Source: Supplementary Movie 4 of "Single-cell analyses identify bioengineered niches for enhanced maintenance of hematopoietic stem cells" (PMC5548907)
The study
The authors sort single haematopoietic stem cells (HSCs) and three closely related multipotent progenitor populations (MPP1, MPP2, MPP3) from mouse bone marrow, measure their gene expression, and follow individual cells in culture by time-lapse microscopy.

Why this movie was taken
It is one of four matching movies, one per population, used to describe how single cells behave under basal culture conditions. This one is labelled MPP3 (Lin- Kit+ Sca-1+, CD150- CD48+ CD34+), from wild-type C57Bl/6 mice. One cell was followed in a microwell 100 µm wide (the large circle in the frame), in serum-free medium with SCF and a low dose of Flt3 ligand, at 37 °C. Single grey-scale panel, apparently transmitted light; no fluorescent marker is mentioned. Imaged at 5× magnification every 3 h; the printed clock runs from 0 to 117 h. No scale bar; the well width gives the scale. The authors scored a cell as dead when it stopped moving on the well surface.

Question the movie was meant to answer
Does a single MPP3 cell divide in culture over about five days, and if so, when and how often?

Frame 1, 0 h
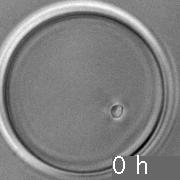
A single MPP3 progenitor has been taken out of the bone marrow and left alone with two growth signals. In the marrow, MPP3 cells sit just downstream of the stem cells. In the usual four-subset scheme, Flt3-negative CD150- CD48+ cells are the myeloid-biased MPP3, and Flt3-positive ones the lymphoid-biased MPP4; both are more proliferative than stem cells and lack self-renewal [PMC8083056]. The sort described here did not use Flt3, so this cell could belong to either subset. SCF engages the Kit receptor it was sorted for, whereas Flt3 ligand can act only if it carries Flt3. Kit signalling through PI3K-Akt and Ras-MAPK normally supports survival and drives growth through G1 towards S phase. With no stroma, serum or neighbours, the experiment asks whether these cues are enough to make this cell divide, and after what delay.

At 0 h the progenitor is one rounded, smooth-edged cell, roughly 8 µm across judged by the well, as expected for a small, non-adherent blood progenitor. Its intact, refractile border suggests it survived sorting, though motility, the authors' test of life, cannot be judged from one frame. The cell shows no furrow or paired daughter, so it is not visibly dividing; whether it is in G0, G1 or already later in the cycle cannot be read without a marker.

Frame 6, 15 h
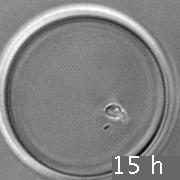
The MPP3 progenitor is alive and actively remodelling its actin cortex, but it has not divided by 15 h. It stays rounded at 3 h, stretches into a short rod by 6 h, is compact again with small surface projections at 9 and 12 h, and is now polarised, its body drawn out into a thinner lobe on one side. It shifts by about a cell diameter between some frames yet stays in the same part of the well, so by the authors' criterion it is living. SCF is a known motility signal, and Kit acting through PI3K and Rac probably contributes. The lobe could be a leading protrusion or a trailing uropod; 3 h sampling cannot say which.

The body looks slightly larger at 12 h, which would fit growth through G1, but spreading could look the same. Neither elongation shows a cleavage furrow, and the tiny speck turning up around the well is far too small to be a daughter.

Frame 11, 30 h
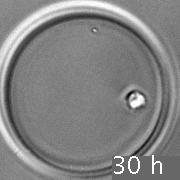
The MPP3 progenitor is still a single, undivided cell at 30 h, and it has switched from a spread, protrusive state to a rounded one. It is flattened and ragged-edged at 18 h and throws out angular projections at 21 h, then is compact and highly refractile from 24 h onward. Actin-driven spreading has probably given way to a contracted cortex with weaker attachment to the floor; some of the extra brightness at 30 h may be a focus shift.

Mitotic rounding is an obvious thought, but mammalian mitosis usually lasts about an hour, and this cell is round at three successive time points with no furrow. Early apoptosis also rounds cells, yet this one has not shrunk or blebbed. It moves roughly 15 µm between each of the last frames, towards the wall, which fits life, although a loosely attached cell could drift. It looks larger than at 0 h, consistent with growth before a first division, but focus limits that reading.

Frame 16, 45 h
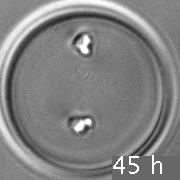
The MPP3 progenitor has divided: the single large, round cell at 30 h is two smaller cells at 33 h, so mitosis and cytokinesis fell within that 3 h gap, unseen. SCF, perhaps with Flt3 ligand, was evidently enough to carry it through one complete cycle without stroma or neighbours. In hindsight, its growth and rounding fit preparation for division, and at 30 h it may have been close to or entering mitosis.

The daughters are already about 30 µm apart at 33 h, and by 36 h they have left the compact state, becoming angular, elongated or tailed. They then cross tens of micrometres between frames, farther than their mother usually did. Their changing polarity fits actin-driven crawling. Yet the midpoint of the pair itself shifts 21-38 µm per interval, nearly as far as each cell, so shared drift of loosely attached cells may contribute as much. Their identities cannot be followed reliably across such jumps.

Both look larger by 45 h, from growth, spreading or both. The lobed outlines at 45 h are probably protrusions rather than furrows; there are still only two cells, both apparently alive, at least 12 h after division.

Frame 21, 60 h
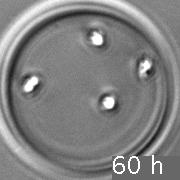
Both daughters have divided, so the MPP3 progenitor is now a clone of four. Two cells at 48 h become four smaller ones at 51 h, and all four persist to 60 h. This second cycle took about 15-21 h, against at least 30 h in culture before the first division. The longer first interval probably includes recovery from sorting and growth-factor-driven re-entry or progress through G1; its daughters, born into sustained Kit signalling, would then start the next cycle with less delay.

The sisters divided within the same 3 h gap, consistent with shared cell-cycle regulators inherited from their mother. At 48 h one was large and round, the other still angular, so prolonged rounding is not required before division.

The granddaughters alternate between elongated and compact shapes, and gather and scatter over tens of micrometres. The changing shapes fit living, motile cells. However, the centre of the clone also shifts about 26-27 µm in each interval from 51 h, more than expected of four cells crawling independently, so shared drift or coordinated movement probably adds to crawling. The two-lobed cell near the wall at 60 h could be polarised or beginning to divide; no third division is established.

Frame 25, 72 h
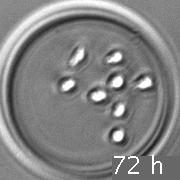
All four granddaughters have divided, so the MPP3 clone has doubled again to eight with no loss. One divides first: at 66 h there are five cells, two small neighbours (probably the new sisters) beside three large, round ones. By 69 h those three have divided too, and all eight persist at 72 h. The third cycle therefore took about 12-18 h in the first cell and 15-21 h in the others, similar to the second. This fits a steady cycling rhythm under continued Kit signalling, with only slight loss of synchrony among relatives, perhaps from unequal inheritance of cell-cycle regulators or mass.

The three cells' size and rounding at 66 h fit late G2 or mitotic entry. The two-lobed cell at 60 h was not completing a division, since the clone still numbered four at 63 h.

The new cells become oval or tailed by 72 h, consistent with renewed polarity and crawling. Whether they remain multipotent or are starting myeloid differentiation cannot be read without markers.

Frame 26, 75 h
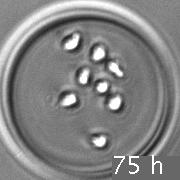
The eight cells are between divisions: the clone still numbers eight at 75 h, with none lost, and is probably in interphase, regrowing after the third round. That is expected 6-12 h after birth, since earlier cycles took about 12-21 h.

The cells keep moving and changing shape, so the clone looks alive. The cell nearest the wall at 72 h has left that position, and several cells now sit closer together in the middle of the well. Individual cells cannot be matched, because their likely steps are as long as the gaps between neighbours. The clone's centre has shifted about 9 µm as a whole, so drift shared by all the cells could account for part of the movement. The altered shapes are the better sign of active cortical remodelling and crawling.

One cell has a broad body and a narrow extension, probably a polarised cell with a uropod or protrusion. The lobes are unequal and it divided too recently for cytokinesis to be likely, though only the next count can exclude it. The close neighbours could be brief contacts; nothing here shows adhesion or signalling between them.

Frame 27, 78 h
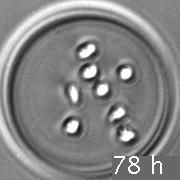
The clone is still between divisions. It numbers eight at 78 h, as at 75 h, so nothing supports a completed division or a loss. The narrow-tailed cell of 75 h was therefore probably polarised rather than finishing cytokinesis. No cell now has that shape, as if it had retracted a uropod or protrusion, although it cannot be recognised individually.

Other cells are reshaped too: one is now a slender spindle, and another, near the wall, has a ragged outline that probably reflects several small protrusions. The clone has rearranged so much that positions no longer identify cells, which suggests typical movements of at least 10 µm in 3 h. Crawling probably contributes, but drift cannot be separated from it here. The changing outlines suggest that actin remodelling continues through interphase, probably supported by Kit signalling.

The cells are now about 9-15 h old, so the oldest are reaching the 12-21 h window of earlier cycles. The elongated, slightly notched cell farthest from the others' centre could be polarised or starting to divide; one frame cannot decide.

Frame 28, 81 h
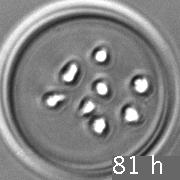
The clone is still between divisions. It numbers eight at 81 h, with no sign of a loss, so the elongated, notched cell of 78 h was most likely polarised rather than dividing. The cells are now about 12-18 h old, all within or entering the 12-21 h range of earlier cycles. They are probably spread through S and G2, though without a marker a slower fourth cycle or a pause in G1 in some cells is equally possible.

Motility continues. One cell has moved out to the side of the group with a broad body and a thin tail pointing back toward its neighbours, as expected of a crawling cell trailing a uropod, although the tail could instead be a protrusion. The two cells nearest the opposite wall look broad and lobed, from growth, spreading or both. Another elongated, slightly waisted cell could be polarised or starting to divide, but similar shapes have repeatedly proved not to be divisions.

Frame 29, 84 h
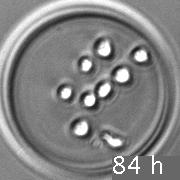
The clone has begun its fourth round of division. It numbers nine at 84 h, up from eight, so the simplest reading is that one cell completed mitosis and cytokinesis since 81 h and none was lost. The parent was born between 63 and 69 h, so its cycle took about 12-21 h, matching earlier rounds and arguing against a general G1 arrest. The other seven cells have not divided, again showing slight asynchrony among relatives.

The new sisters cannot be identified securely. The two smallest, compact cells are candidates by size, but they lie about 22 µm apart, no closer than many other pairs. The closer central pair is an alternative. The clone reshuffles too much between frames for either pair to be traced back to a mother.

The large, round cell beside that central pair may be nearing mitosis. The narrow-ended cell near the wall is probably polarised; the faint patch beside it is too indistinct to count as a cell.

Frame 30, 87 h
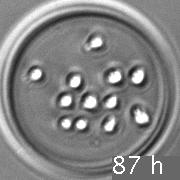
The fourth round of division is now well under way. The clone has gone from nine cells to twelve since 84 h, so the simplest reading is that three more cells divided and none died. Cells born at 81-84 h are too young to divide again, so half of the eight third-round cells have probably divided and four remain. The new cycles took about 15-24 h, overlapping earlier rounds. Synchrony has loosened a little more, as expected when small differences in G1 length or inherited regulators add up over generations.

The clearest new sisters are two small, round cells about 10 µm apart, beside where a large cell sat at 84 h, so that cell is the likely mother. The other new sisters cannot be paired because the clone has reshuffled. One small cell now sits alone near the wall, about 20 µm from any 84 h position, so daughters probably disperse soon after birth.

Other cells are wedge-shaped, ragged or carry a short knob, probably uropods or protrusions of living, polarised cells.

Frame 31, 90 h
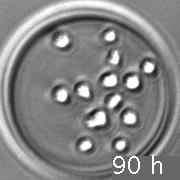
The fourth round of division continues. The clone numbers at least thirteen at 90 h, up from twelve, so the simplest reading is that one more third-round cell has divided and none has died. About five of those eight have now divided and three remain. The latest parent's cycle took about 18-27 h, so the slower cells are lengthening the spread in cycle time rather than clearly stopping.

The new sisters cannot be identified. The two small sisters side by side at 87 h have left that spot, and the nearest cells are now more than 10 µm away, which supports early dispersal after birth. Two cells also now occupy a previously empty area near the wall, consistent with continued crawling.

The largest body has a broad end and a thick lobe, about 12 µm long overall. It could be a polarised cell, one in cytokinesis or two touching cells, which would make fourteen. Other cells are rod-shaped or wedge-shaped, probably through continuing actin remodelling.

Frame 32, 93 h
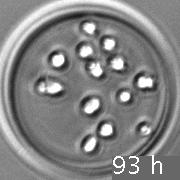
The clone is probably pausing late in its fourth round. It numbers at least thirteen at 93 h, as at 90 h, so no further division or loss is established. The large lobed body of 90 h was therefore more likely one polarised cell, though poor matching leaves this open. About three third-round cells would remain undivided, now 24-30 h old and slower than their relatives.

Three bodies could include these laggards. Two are about 10-12 µm long with nearly equal lobes and a slight waist, as expected in cytokinesis, though polarised cells can look alike. The third, about 16 µm long, has a seam between a small, dim lobe and a larger one; it may be a cell with a protrusion or two touching cells, making fourteen.

Motility continues, with several cells regathered in a loose group. One small cell by the wall is dim and mottled. It could be flattened, out of focus or beginning to die; only its later movement can tell.

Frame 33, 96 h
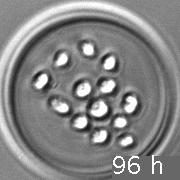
The clone remains between divisions. It numbers thirteen at 96 h, as at 93 h, so no completed division or loss is established. The waisted and seamed bodies of 93 h were therefore more likely polarised cells than cells in cytokinesis. If the earlier counts are right, about three third-round cells are now 27-33 h old and still undivided, either cycling slowly or paused in G1. The first fourth-round cells are 12-15 h old and only now entering the usual division window.

The largest cell, about 11 µm across and rounded near the middle of the clone, could be a laggard that is still growing. Its neighbour has a notch on one side only, which fits bending or a protrusion better than a furrow.

The cells have drawn inward from several parts of the wall, by crawling, drift or both; nothing shows whether they attract one another. The small mottled cell's position is empty. All thirteen cells are refractile over at least part of their body, although one elongated cell has a mottled end, and no shrunken remnant is left behind. The mottled cell therefore probably moved and lived, but it cannot be recognised.

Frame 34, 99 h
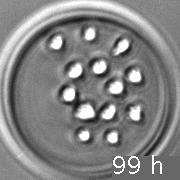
The clone is still between divisions. It numbers thirteen at 99 h, for the fourth frame running, so no completed division or loss is established. If the earlier counts are right, the three undivided third-round cells are now 30-36 h old, well past their relatives' cycle times, and a prolonged or paused G1 looks more likely. The two oldest fourth-round cells are only 15-18 h old, so the plateau need not mean the whole clone is stopping.

The large, round cell of 96 h, recognisable by size, has probably become the broad wedge about 9 µm away, roughly 12 µm wide and still the largest. Its rounding was therefore not mitosis under way; it has gone back to spreading or crawling.

Last frame's gathering has partly reversed: three cells now lie nearer the wall, while cells on another side have left it. That is partly a net shift of the whole clone by about 8 µm, so drift may add to crawling; the loosening still argues against lasting mutual attraction. One cell near the wall trails a narrow tail, probably a uropod.

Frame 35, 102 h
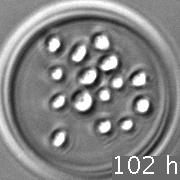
The clone is dividing again. It numbers fifteen at 102 h, up from thirteen, so the simplest reading is two divisions and no loss, ending the plateau. The parents could be the oldest fourth-round cells, which would open a fifth round after 12-21 h, or laggards finishing a slow fourth cycle of 30-39 h. The first fits earlier timing better, but lineage cannot be traced. Either way, the plateau did not mark a general cell-cycle exit.

Two small, compact cells about 11 µm apart could be new sisters, but cells move too far between frames to link them to a mother. The second pair cannot be identified.

The largest cell is probably the former wedge, matched by size, moved about 7 µm and rounded again, still undivided. Rounding may precede mitosis, but it rounded at 96 h without dividing. The dim spot within it could be a vacuole, a surface dip or a focus effect. Its neighbours are elongated and have regrouped, consistent with continued crawling.

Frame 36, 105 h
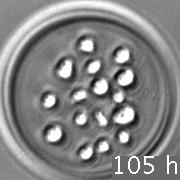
The clone is still dividing. It numbers sixteen at 105 h, up from fifteen, so the simplest reading is one more division and no loss. A fourth-round parent would have cycled in about 12-24 h, in line with earlier rounds, and a laggard in about 33-42 h. The new sisters cannot be paired, because several small cells are scattered through the lower half of the clone.

The largest cell has probably travelled nearly 30 µm without dividing; it is matched by size alone, being still far larger than any relative. It is now a broad oval about 13 µm long, so its rounding at 102 h was again not imminent division. A small dim spot lies near its middle, in a different place from the off-centre dim area of 102 h, so the two need not be one structure; a vacuole, a surface dip or an optical effect all remain possible. The cell could be a growing laggard or an early differentiating cell, but neither can be established without markers.

One small cell is now a slender, bent rod and another has a faint tail, consistent with continuing polarity and crawling.

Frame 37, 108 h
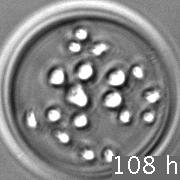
The clone is still dividing, and a fifth round has very probably begun. It numbers eighteen at 108 h, up from sixteen, so the simplest reading is two divisions and no loss, although the clock label could have hidden a cell. That makes about five divisions since 99 h, and only three third-round laggards remained, so at least some parents must be fourth-round cells, if the earlier counts are right. Their cycles would have lasted about 15-27 h.

Two small cells about 10 µm apart are candidate sisters, but neither pair can be traced to a mother.

Five large cells now stand clearly apart from the thirteen smaller ones, as expected when relatives have drifted out of phase. The large cells could be in S or G2, yet all appear bigger than cells were just before the second and third divisions, so they may instead be growing without dividing.

The largest is probably the same cell as before, by size. It would have moved about 30 µm and become triangular, which fits spreading or crawling rather than mitosis. Slender and pointed cells elsewhere suggest continued polarity.

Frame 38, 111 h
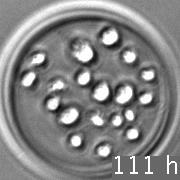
The clone is still dividing, though more slowly than in the previous interval. It numbers nineteen at 111 h, up from eighteen, so the simplest reading is one more division and no loss, although a cell emerging from behind the clock label could mimic it. A fourth-round parent would have cycled in about 18-30 h, a laggard in about 39-48 h.

The two smallest cells, about 9 µm apart, are the likeliest sisters, but their mother is uncertain because a small cell already lay between their positions at 108 h. Larger and smaller cells still coexist, consistent with continuing asynchrony.

The largest cell, if matched correctly, has moved nearly 30 µm and remains undivided. Its dim area is now a broader, grainy patch reaching its edge, which weakens the single-vacuole reading: a thin, ruffled margin or a cluster of small vacuoles now fits better. Differentiation or early damage is possible, but its apparent movement suggests it is alive.

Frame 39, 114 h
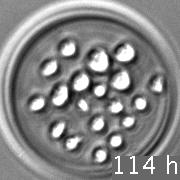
The clone has paused or is between divisions. It numbers nineteen at 114 h, as at 111 h, so no completed division or loss is established. Five clearly larger cells remain among smaller ones, and together they cover about 15% more area than at 111 h, so the simplest reading is that these have not divided and are still growing or spreading. One 3 h plateau is no evidence of cell-cycle exit, since earlier pauses ended in new divisions.

The largest cell, probably about 12 µm from its last position, has lost its grainy patch and regained a smoother outline. This weakens early damage and fits a ruffled margin that has retracted. Other large cells now show a similar dim notch on the same side, so part of this darkening may be optical shading.

The two smallest cells of 111 h no longer lie side by side, consistent with dispersal. One cell carries a thin, pointed projection, probably a uropod or protrusion, and the widespread rearrangement fits continued crawling, though drift may contribute.

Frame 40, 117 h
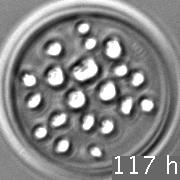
The clone ends still proliferating. It numbers twenty at 117 h, up from nineteen, so the simplest reading is one more division and no loss, although a cell emerging from behind the clock label could mimic it. Two small cells about 11 µm apart are candidate sisters, but the two smallest cells lie on opposite sides of the well, one of them near the label, so the new pair is uncertain. Five large cells remain, so their mother was probably a smaller one.

The largest cell, if matched correctly, is now about 16 µm long, with its grainy patch back along one edge. That favours repeated ruffling over a one-off retraction, though vacuoles or two touching cells are possible. Two other large cells have dim spots inside their outlines, so edge shading cannot explain everything.

This MPP3 cell therefore divided first at 30-33 h and doubled about 4.3 times, with no death established. Growth clearly slowed: eight cells needed 48 h to reach twenty, whereas earlier doublings took about 18 h. Large cells that grow without dividing, early differentiation or depleted growth factors could contribute; markers would be needed to tell.

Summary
One MPP3 progenitor, isolated with SCF and low Flt3 ligand, survived, grew and founded a clone. SCF acting through Kit probably supplied most of the survival, growth and motility signals, although no signalling was measured. The founder alternated between spreading and rounding, enlarged, and divided between 30 and 33 h. Its descendants then doubled almost in step: four cells at 51 h and eight by 69 h, with cycles of about 12-21 h. The longer first interval probably includes recovery from sorting and progress through G1.

From 81-84 h, divisions drifted out of phase. The clone numbered 12 at 87 h, held at about 13 from 90 to 99 h, then reached 15 at 102 h and 20 at 117 h. Eight cells needed roughly 48 h to become twenty, so average growth slowed. By 108 h the clone had split into five large cells that kept enlarging and a larger set of small ones. Cells kept changing shape and dispersing, as crawling cells would, but the two- and four-cell clones also shifted as a group, so drift may contribute. No death was established: a bystander cell that died in the companion MPP2 well shrank by 15 h to a speck that stayed put, and nothing like that appears here.

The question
Yes: this MPP3 cell divides repeatedly. The first division fell between 30 and 33 h, the second round between 48 and 51 h, and the third between 63 and 69 h. A fourth began at 81-84 h, and a fifth very probably by 108 h. Twenty cells at 117 h require at least 19 divisions, or about 4.3 doublings.

The movie answers clearly whether and when division starts, and how often through 69 h. Later it answers only partly: cells move about as far in 3 h as the gaps between them, and the clock label hides part of the well, so lineages cannot be traced and individual late cycles are uncertain. One cell also cannot represent all MPP3 cells, and a sort without Flt3 may include lymphoid-primed MPP4 cells.

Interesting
1. Five late cells become much larger than their relatives and show no sign of dividing from 108 to 117 h, while their summed area grows by about a quarter. All appear larger than cells were just before the second and third divisions; the largest is about 16 µm long at 117 h. They may grow while cycling slowly, start myeloid differentiation or become polyploid. The size difference is fairly certain, though spreading or touching cells may contribute; the cause is a guess. Denser imaging with FUCCI, DNA-content staining and lineage markers would separate these.

2. Relatives divide nearly together for three rounds, then lose synchrony as growth slows. Inherited cell-cycle regulators could diverge, or growth factors could run down. The timing change is clear for this clone; its cause is not. Lineage-resolved CDK2 reporters, repeated clones and fresh-medium replacement would test both.

3. New sisters can separate within 3 h, as the first pair did, and cells keep polarising and rearranging, whereas cells in the companion HSC and MPP2 wells often sit in touching pairs. Dispersal could limit contact or local competition. Active motility is likely but not separated from drift, and its function is speculative. Minute-scale tracking with Rac or Kit inhibitors, plus killed cells as drift controls, would test it.

